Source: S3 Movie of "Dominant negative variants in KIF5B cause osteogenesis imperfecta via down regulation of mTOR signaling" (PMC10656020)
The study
The authors found variants in KIF5B, which encodes the heavy chain of the motor protein kinesin-1, in people with a bone disorder. They put one variant into the matching position of the C. elegans gene unc-116 (T90I) and test what it does to the animal and to cargo transport in neurons.

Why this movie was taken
It is a control for the transport assay. The worm is heterozygous ("hets") for unc-116(T90T), an edit with only the silent DNA changes made during genome editing and no amino acid change. A GFP marker (jsIs609, mec-7p::mitoGFP) labels mitochondria in touch neurons; the assay images the anterior neurite of the ALM neuron. Mitochondria appear bright on a grey image. L4 worms were immobilised with levamisole and filmed on a spinning disk confocal microscope, 63x objective, 1 frame per second for 5 min (printed clock 0 to 300 s). Single panel, scale bar 10 µm. The frames do not mark which end is nearer the cell body.

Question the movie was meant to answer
Which mitochondria along the neurite move and which stay in place over 5 min, and how far, how fast and in which direction do any moving ones go?

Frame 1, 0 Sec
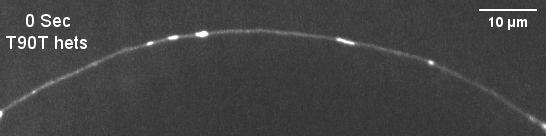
The ALM touch neuron sends a long, thin process toward the head, and its mitochondria must be delivered along it to supply ATP and buffer calcium far from the cell body. From other work, the microtubules here point mostly plus-end outward, so kinesin-1 (UNC-116 heavy chain) drives mitochondria away from the soma and dynein brings them back, while many mitochondria stay docked. T90 sits in kinesin's ATP-binding P-loop; mutating the matching human threonine (T87A) destabilises that loop (PMC5307337), so a T-to-I change could impair the motor. This animal carries only silent changes, so its motor protein should be normal, and the movie should show baseline transport.

At time zero, mitoGFP shows discrete mitochondria unevenly spread along about 100 µm of neurite. Three lie within roughly 10 µm of each other; after a gap of about 25 µm comes an elongated one about 3 µm long, then a small one about 15 µm further on, with more cut off at both ends of the field. Dimmer specks may be small mitochondria. The faint continuous signal tracing the neurite is probably GFP that was not imported, and it shows that the process is unbroken between mitochondria. One frame cannot separate docked from moving mitochondria, nor is the direction of the soma marked.

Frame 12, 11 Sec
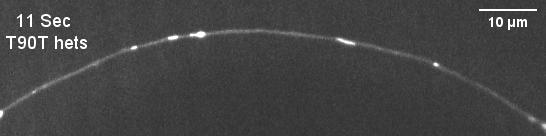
Motors are hauling some mitochondria while neighbours on the same neurite stay put. The smallest of the clustered three travels about 2.8 µm away from the other two. It slows to about 0.1 µm/s around 4-7 s, then speeds up to about 0.45 µm/s, without reversing. That pattern suggests motors working against drag or a weak tether.

Farther from the cluster on the same side, a much dimmer speck, probably a very small mitochondrion, runs about 6 µm the same way at roughly 0.6 µm/s. It hardly slows, so little seems to hold it.

The lone small mitochondrion beyond the elongated one first slips back slightly, then from about 6 s moves roughly 1 µm the opposite way along the neurite. If microtubules are uniformly oriented, it and the cluster traveller are probably on different motors, kinesin-1 and dynein, though the unmarked soma leaves unclear which is on which.

The largest cluster member keeps its main body in place while a thin extension grows about 1 µm toward its middle neighbour. A motor may be pulling out a tubule, or a smaller mitochondrion may be emerging alongside. The middle and elongated mitochondria hold position, probably docked, which also rules out whole-worm drift.

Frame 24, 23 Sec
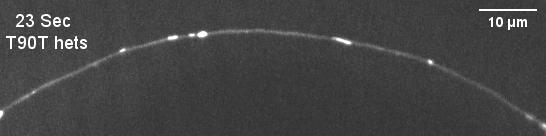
Transport here comes in short runs broken by pauses. The small mitochondrion that left the cluster goes about 1.5 µm further by 13 s, near 0.7 µm/s, creeps slightly until 15 s, then stays put through 23 s. Its motors have probably let go or been stalled by an anchor.

The dim speck running ahead of it reaches a small stationary mitochondrion near the field edge at about 13 s, waits there until about 20 s, then leaves on the far side in its original direction. The docked one does not move. The mobile one probably worked its way past it; an exchange of material cannot be excluded.

The lone mitochondrion moves slightly farther from the cluster until 13 s, then reverses and travels about 1.4 µm back toward the elongated one by 19 s, and pauses. Its load probably carries both kinesin-1 and dynein, with control passing between them, so the opposite runs noted earlier need not mean mitochondria committed to different motors. The elongated mitochondrion and the speck near that end shift only about 0.5 µm the same way, too little to explain the reversal.

The largest mitochondrion's extension is now a separate small spot, while its body looks rounder. This suggests fission, or a neighbour pulling clear; a thin, dim connection cannot be excluded. The middle mitochondrion remains docked.

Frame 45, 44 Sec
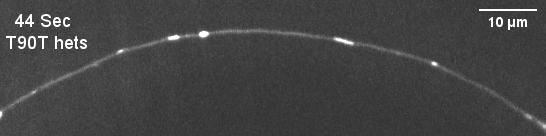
Both directions of transport stay active on the lone mitochondrion beyond the elongated one. It runs about 2.6 µm away from the cluster by 28 s (fastest near 0.7 µm/s), returns about 2.8 µm by 37 s, pauses to 41 s, then heads out about 1 µm again. Such repeated reversal with almost no net progress suggests kinesin-1 and dynein alternating on one cargo. A motor pulling outward against an elastic tether that draws the mitochondrion back would also fit, because both returns end at nearly the same point.

The spot that separated from the largest mitochondrion creeps until 34 s, then moves at roughly 0.2-0.3 µm/s to the middle mitochondrion and touches it by 40 s. From about 41 s a much dimmer speck lies about 1 µm short of the contact, while the rest of the spot has merged with the middle mitochondrion's signal. The spot therefore probably consisted of two mitochondria, or divided as it arrived. This independent travel argues against a short tether to the largest body. Fusion with the middle one and simple overlap cannot be told apart at this resolution.

The dim runner near the field edge carries on and reaches the mitochondrion there by about 32 s. The largest, middle and elongated mitochondria remain docked, and the earlier traveller from the cluster has barely moved since stopping.

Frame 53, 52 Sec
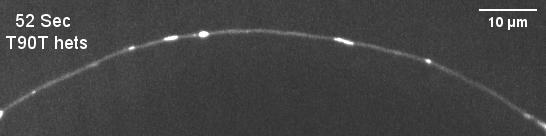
The mitochondrion that left the cluster and had been parked since about 15 s is picked up again, now in the opposite direction. It barely moves until 47 s, then travels about 2 µm back toward the cluster, near 0.5 µm/s from 48 to 51 s, and pauses. Its earlier stop was therefore a reversible pause, not permanent anchoring, and this cargo too probably carries both kinesin-1 and dynein.

The dim speck left between the middle and largest mitochondria travels about 1.4 µm back toward the largest and nearly touches it by 52 s. Material that came out with one spot thus goes two ways: most of it stays with the middle mitochondrion while a small part returns, probably on the opposing motor.

The lone mitochondrion holds until 47 s, jumps about 0.7 µm toward the elongated one within a second, then creeps to roughly 1 µm in total, another reversal. The elongated and largest mitochondria stay put, so tissue drift cannot explain these runs.

The middle mitochondrion, until now docked, looks stretched: its end facing the returning traveller advances about 0.7 µm while the other end shifts much less. A motor may be pulling on one tip, or the spot that arrived at 40 s may be sliding along it.

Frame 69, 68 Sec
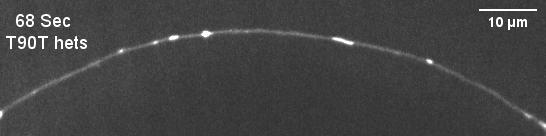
A small mitochondrion now leaves the far side of the middle one, probably the spot that arrived from the largest at 40 s and has slid past. A constriction appears by about 57-60 s, the gap widens slowly to 65 s, then the small piece runs about 1 µm in 3 s away from the body, ending about 3 µm from it in its original direction. The body returns to about 1.8 µm, close to its length before the spot arrived, after reaching about 2.6 µm while the two overlapped. Passage without lasting fusion explains this most simply; fusion followed by fission of an equal share would look the same with one marker.

The dim speck that was heading back merges with the largest mitochondrion's signal at about 54 s. From then until 68 s the far end of that body extends by roughly 0.6 µm, as expected if the speck is creeping along it.

The earlier traveller reverses again, running about 1.2 µm away from the cluster by 55 s, near 0.5 µm/s, then creeping perhaps 0.5 µm more. Like the lone mitochondrion, it shuttles back and forth, consistent with both motors on one cargo.

The lone mitochondrion now rests, and the largest and elongated bodies stay docked.

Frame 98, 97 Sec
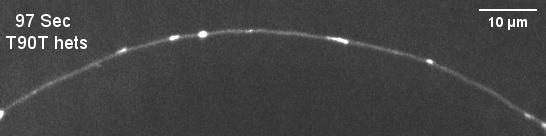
Motors now carry two small mitochondria in opposite directions away from the cluster. The piece that left the middle mitochondrion continues about 3 µm by 73 s, near 0.6 µm/s, and reaches the earlier traveller by 78 s. They remain one elongated signal through 97 s, which could be fusion or just close apposition.

A second small mitochondrion leaves the largest one on its far side. It is already about 2.4 µm clear at 73 s, travels toward the elongated mitochondrion at about 0.4-0.5 µm/s, slows after about 80 s and nearly stops by 92 s, about 8 µm from the body and just past a faint stationary speck. It probably includes the dim speck that merged with the largest from the other side at 54 s and continued the same way. It looks about twice as bright as that speck, so part of the largest mitochondrion may have left with it by fission, or a hidden neighbour may have driven out.

The elongated mitochondrion, docked until about 87 s, slides nearly 1 µm toward the cluster with a thin leading end, probably pulled from its tip. The lone mitochondrion and the remaining middle body stay still, so tissue drift is an unlikely cause.

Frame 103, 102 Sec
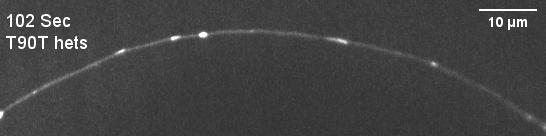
The lone mitochondrion beyond the elongated one starts moving again after resting for roughly 45 s. It holds until about 99 s, then moves away from the cluster, slowly at first and fastest in the last second (roughly 0.4-0.5 µm/s), covering about 0.8 µm by 102 s. Its last run went the other way, so this is another change of direction after a long pause. The motors probably stayed attached but inactive or balanced, and one team then won; release from a temporary anchor would look the same.

The largest, middle and elongated mitochondria shift by no more than about 0.3 µm, so this run is not tissue drift, and the elongated one's slide toward the cluster has stalled. The spot shed near the largest mitochondrion remains parked, and the joined pair beyond the middle one is still a single signal. The far part of the neurite dims as a whole at 102 s, probably from focus, so its mitochondria's fainter mitoGFP does not indicate a loss.

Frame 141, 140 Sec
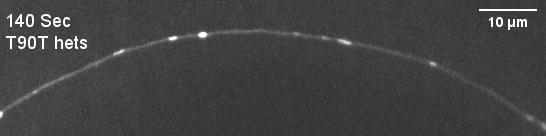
The small mitochondrion that came from the largest one resumes its outward trip. It stays parked until about 121 s, starts slowly, then runs steadily near 0.5 µm/s from 127 to 140 s toward the elongated mitochondrion. It gains about 7.5 µm and ends some 16 µm from the largest body. Because it restarts in its original direction, the same motor team probably re-engaged after a pause, unlike the shuttling cargoes.

The elongated mitochondrion now seems to divide. Its thin end facing the cluster stays in place while the main body, still stretched toward it at 114 s, moves back almost 1 µm between about 115 and 118 s, leaving the tip as a separate spot about 3 µm away. Fission of a stretched tip, releasing tension, would explain such a quick recoil; a small neighbour that had been lying against it and was released would look similar.

The lone mitochondrion shuttles again. It reaches about 1.5-2 µm outward at 106, 117 and 132 s and comes back each time to within about 0.8 µm of its resting place. A repeated return to one place fits an elastic tether or alternating motors.

The largest and middle bodies and the joined pair stay essentially docked, which rules out drift as the cause of the long run.

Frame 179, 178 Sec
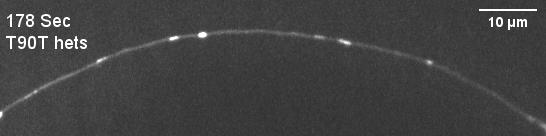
Motors now haul the joined pair beyond the middle mitochondrion as a single load. It holds until about 146 s, starts slowly, covers roughly 1.3 µm at about 0.2 µm/s between 159 and 165 s, and nearly stops by 172 s, ending about 3.5 µm farther from the cluster. Its two parts keep together as one rod throughout, which favours fusion or firm attachment over chance apposition. It is slower than the single mitochondria earlier, perhaps because a bigger load meets more drag or retains an anchor or opposing motors.

The long-distance traveller keeps going and reaches the spot shed by the elongated mitochondrion at about 145 s, covering 5 µm at about 1 µm/s. The joined signal then shifts back and forth by about 1 µm until roughly 160 s, settles, and is nearly twice as long as the spot was alone. The two therefore probably lie end to end, with motors of both still pulling at first; fusion is unproven.

Near the field edge, a dim speck enters at about 166 s, runs about 5 µm toward the cluster at 0.4-0.5 µm/s and reaches the small docked mitochondrion there by 178 s, opposite to the joined pair's direction.

The largest, middle and elongated mitochondria remain docked, while the lone one shifts only about 0.5 µm.

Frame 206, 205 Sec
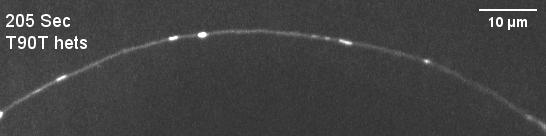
The joined pair beyond the middle mitochondrion makes its longest trip so far, so its stop at 172 s was only a pause. It sits still until about 182 s, then travels about 7.5 µm farther from the cluster by 205 s without reversing, near 0.3 µm/s and peaking around 0.45 µm/s at 192-196 s. It remains one rod, strengthening the case for fusion or firm attachment. These speeds approach those of single mitochondria, so an anchor or opposing motors may have slowed the earlier run more than load size did.

The small docked mitochondrion near the field edge, joined by the dim incomer at 178 s, is no longer fixed: the two together creep about 1 µm toward the cluster, against the oncoming pair. The incomer's motor may be pushing or dragging it.

The lone mitochondrion shuttles again: about 2 µm away from the cluster by 187 s, nearly all the way back by 192 s, then a slow creep to end about 0.5 µm nearer the elongated one.

The dim signal near the elongated mitochondrion resolves by 205 s into two specks about 2 µm apart, supporting two apposed mitochondria, though new fission would look similar. The largest, middle and elongated mitochondria remain docked.

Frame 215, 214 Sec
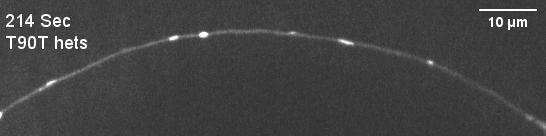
The two specks beside the elongated mitochondrion now part in opposite directions. Opposing motors probably pull on separate cargoes, which supports the view that they were two mitochondria lying together. From 206 s the speck nearer the cluster runs toward it, averaging about 0.75 µm/s until 210 s, then slows and stops by 212 s, almost 4 µm away. If this is the long-distance traveller, it has reversed. From about 210 s the other speck moves roughly 1-1.5 µm the opposite way and merges with the elongated mitochondrion's signal by 212-214 s. This could be fusion, as if the shed tip had rejoined its source, or simple apposition.

The joined pair holds until about 206 s, then moves about 2 µm farther from the cluster, mostly at about 0.6 µm/s between 208 and 210 s. It stops close behind a dim speck, perhaps at an obstacle or shared docking site.

The lone mitochondrion drifts slightly toward the elongated one, then ends about 0.6 µm farther out. The large bodies remain docked.

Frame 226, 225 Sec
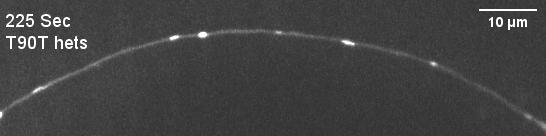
Two small mitochondria resume earlier runs, again in opposite directions, while most of the mitochondrial mass stays docked. The joined pair beyond the middle mitochondrion moves on about 0.9 µm to meet the dim speck by 216-218 s, and the two become one compact signal. It then only creeps for about 5 s before advancing again by nearly 1 µm from 223 to 225 s, when it looks thinner and drawn out. Motors probably pull on its leading end while the rear lags, although the speck moving ahead would look similar. The speck was therefore a temporary obstacle at most, not a lasting docking site.

The probable long-distance traveller creeps to about 221 s, then heads toward the cluster at roughly 0.4 µm/s, gaining about 2.5 µm overall. Its restart in the same direction suggests that the opposing motor team stays in control after its reversal.

The lone mitochondrion shifts about 0.6 µm outward. The largest, middle and elongated bodies move no more than about 0.3 µm, so drift does not explain the two longer runs.

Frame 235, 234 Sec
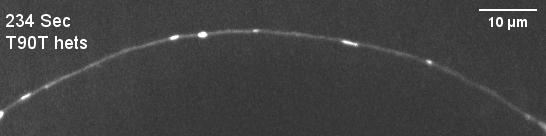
Motors finally carry the joined pair clear of the site where it met the dim speck. The pair moves about 2.5 µm farther from the cluster, near 0.3 µm/s, and regains a compact rod shape. A fainter spot separates behind it by 228 s and then stays put, ending about 4 µm behind, with a dimmer speck close beside it on the cluster side. This suggests that the pair squeezed past a small docked mitochondrion, and past the dim one that had joined it, without lasting fusion, so the drawn-out shape at 225 s was probably organelles parting; fission of the pair's trailing end would look similar.

The probable long-distance traveller continues toward the cluster, covering about 4 µm in uneven bursts (close to 1 µm/s at its fastest) without reversing, and is now about 9 µm from the largest body.

The lone mitochondrion steps back about 0.8 µm toward the elongated one between 228 and 231 s, then pauses. The elongated one lengthens about 0.5 µm on its far side, perhaps by motor pulling or the merged speck shifting along it. The largest and middle bodies remain docked.

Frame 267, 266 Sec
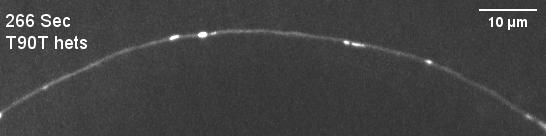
Motors bring the probable long-distance traveller almost back to the largest mitochondrion. Until about 250 s it hovers, shifting back and forth by about 1 µm within the same stretch where it had parked from about 92 to 121 s on the way out, beside a faint stationary speck. That site probably holds a docking anchor or obstacle that acts in both directions. The traveller then moves about 7 µm toward the cluster, at roughly 0.4 µm/s, holds at about 256-260 s, and goes on at about 0.6 µm/s, near 1 µm/s in the last seconds. It ends about 2 µm from the largest body.

The joined pair travels the opposite way. It covers about 2 µm by 239 s and slows to roughly 0.15 µm/s as it nears the mitochondrion at the field edge. By 255 s it is no longer distinguishable, so it either lies against that body or has left the field. The faint spot it passed stays docked, but the dimmer speck beside it leaves at about 248 s and runs some 6 µm toward the cluster by 266 s, with one pause. It is probably the mitochondrion that entered at 166 s, so oncoming cargoes have passed each other.

The elongated mitochondrion lengthens, and by 266 s a gap separates a small cluster-side piece from the main body, which has shifted about 1 µm away. This could be fission under pulling, or a neighbour parting from it. The largest, middle and lone mitochondria barely move.

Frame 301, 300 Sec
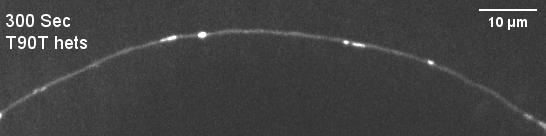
The probable long-distance traveller slips past the largest mitochondrion rather than rejoining it. It reaches that body at about 267 s, appears on the other side by 270-272 s, is about 1.5 µm beyond by 277 s, touches the middle mitochondrion at about 284 s and merges with its signal by 294 s. By 300 s that signal has a thin extension of about 1.5 µm on its far side. This repeats the 40-68 s sequence, making sliding past docked organelles more likely than fusion then fission in both cases.

A small mitochondrion leaves the field-edge body toward the cluster at about 275 s, moves about 2 µm, waits until 286 s, then covers about 5 µm at 0.6 µm/s and stops at 294 s about 1 µm short of the docked faint spot. It may be part of the joined pair, reversing; a newcomer would look similar.

The elongated mitochondrion's gap partly fills between about 271 and 282 s and is clear from 284 s, so fission is likely but unproven.

Over 5 min, large mitochondria stay mainly docked while small ones run both ways, typically at 0.3-0.8 µm/s. In wild-type ALM processes outward and returning mitochondrial traffic balance, and both fall in an unc-116 mutant (PMC5997755), so two-way traffic is what normal kinesin-1 should allow. The unmarked soma prevents assigning each direction to a motor.

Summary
The ALM touch neuron's process relies on motors to distribute mitochondria, while docking holds many in place. MitoGFP shows the large mitochondria staying put while small ones run, pause and reverse. By 11 s small mitochondria move in both directions, including a very dim one that runs to the field edge by 32 s. The lone mitochondrion beyond the elongated one makes repeated outward excursions and comes back, with almost no net gain. The first traveller from the cluster shuttles until 68 s and meets a second by 78 s. The joined pair then travels only away from the cluster (about 146-255 s) and passes a faint docked spot by 234 s. A dim speck enters the largest mitochondrion's signal at 54 s, and a brighter spot emerges on the other side by 73 s, parks, and runs out to join a spot beside the elongated mitochondrion at 145 s. Probably the same one returns from about 205 s, hovers where it had parked before, slips past the largest body at 267-277 s and merges with the middle one's signal by 294 s. The elongated mitochondrion is stretched from about 87 s, recoils from its tip at 115-118 s and shows a second gap from 266 s.

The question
The movie answers this partly. The largest and middle bodies stay in place (compare 0, 140 and 300 s); the elongated one shifts only about 1 µm. The lone mitochondrion runs up to about 2.7 µm outward and returns, with almost no net displacement. The joined pair goes more than 20 µm away from the cluster (140, 214 and 234 s). The probable long-distance traveller goes about 21 µm out and then back (140, 214, 266 and 300 s). Very dim specks run about 14 µm away from the cluster at 0-32 s and 5-6 µm toward it at 166-178 s and 248-266 s. Runs are typically 0.3-0.8 µm/s, near 1 µm/s at most (140-145 s), in both directions. Identities are uncertain wherever signals merge, and focus loss from 102 s dims one half of the neurite. The unmarked soma prevents calling runs anterograde or retrograde, and one control neurite cannot show an effect of T90I.

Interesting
1. Small mitochondria repeatedly meet docked ones, wait, and a small one leaves the other side (13-20 s, 40-68 s, 54-70 s, 267-300 s). The long-distance traveller also stalls at the same place going out and coming back. I think docked organelles act as obstacles that can be passed, and that sliding past is likelier than fusion then fission, with moderate confidence; the middle body regains its earlier length after one passage, but the spot leaving the largest at 70 s is brighter than the speck that went in. Photoconverting one mitochondrion would show whether contents mix; fzo-1 and drp-1 mutants would test fusion and fission.
2. The first traveller reverses repeatedly alone, but after joining another mitochondrion it rests for about 70 s and then goes more than 20 µm one way. Contact might change motor balance or number. Confidence is low, from one example. Many kymographs, comparing runs before and after contact with labelled kinesin-1 and dynein, would test this.
3. The lone mitochondrion's clear excursions (peaks at 13, 28, 46, 106, 117, 132, 187 and 226 s) all go outward and mostly end within about 0.8 µm of one place. Alternating motors or an elastic tether could explain it; the return to one place leans slightly toward a tether, but I am confident of the behaviour, not the cause. High-speed tracking alongside a microtubule-end or anchor marker, plus partial dynein or kinesin-1 loss, could separate them: a tether predicts a fixed return point, while motor alternation predicts altered run lengths when one motor is reduced.

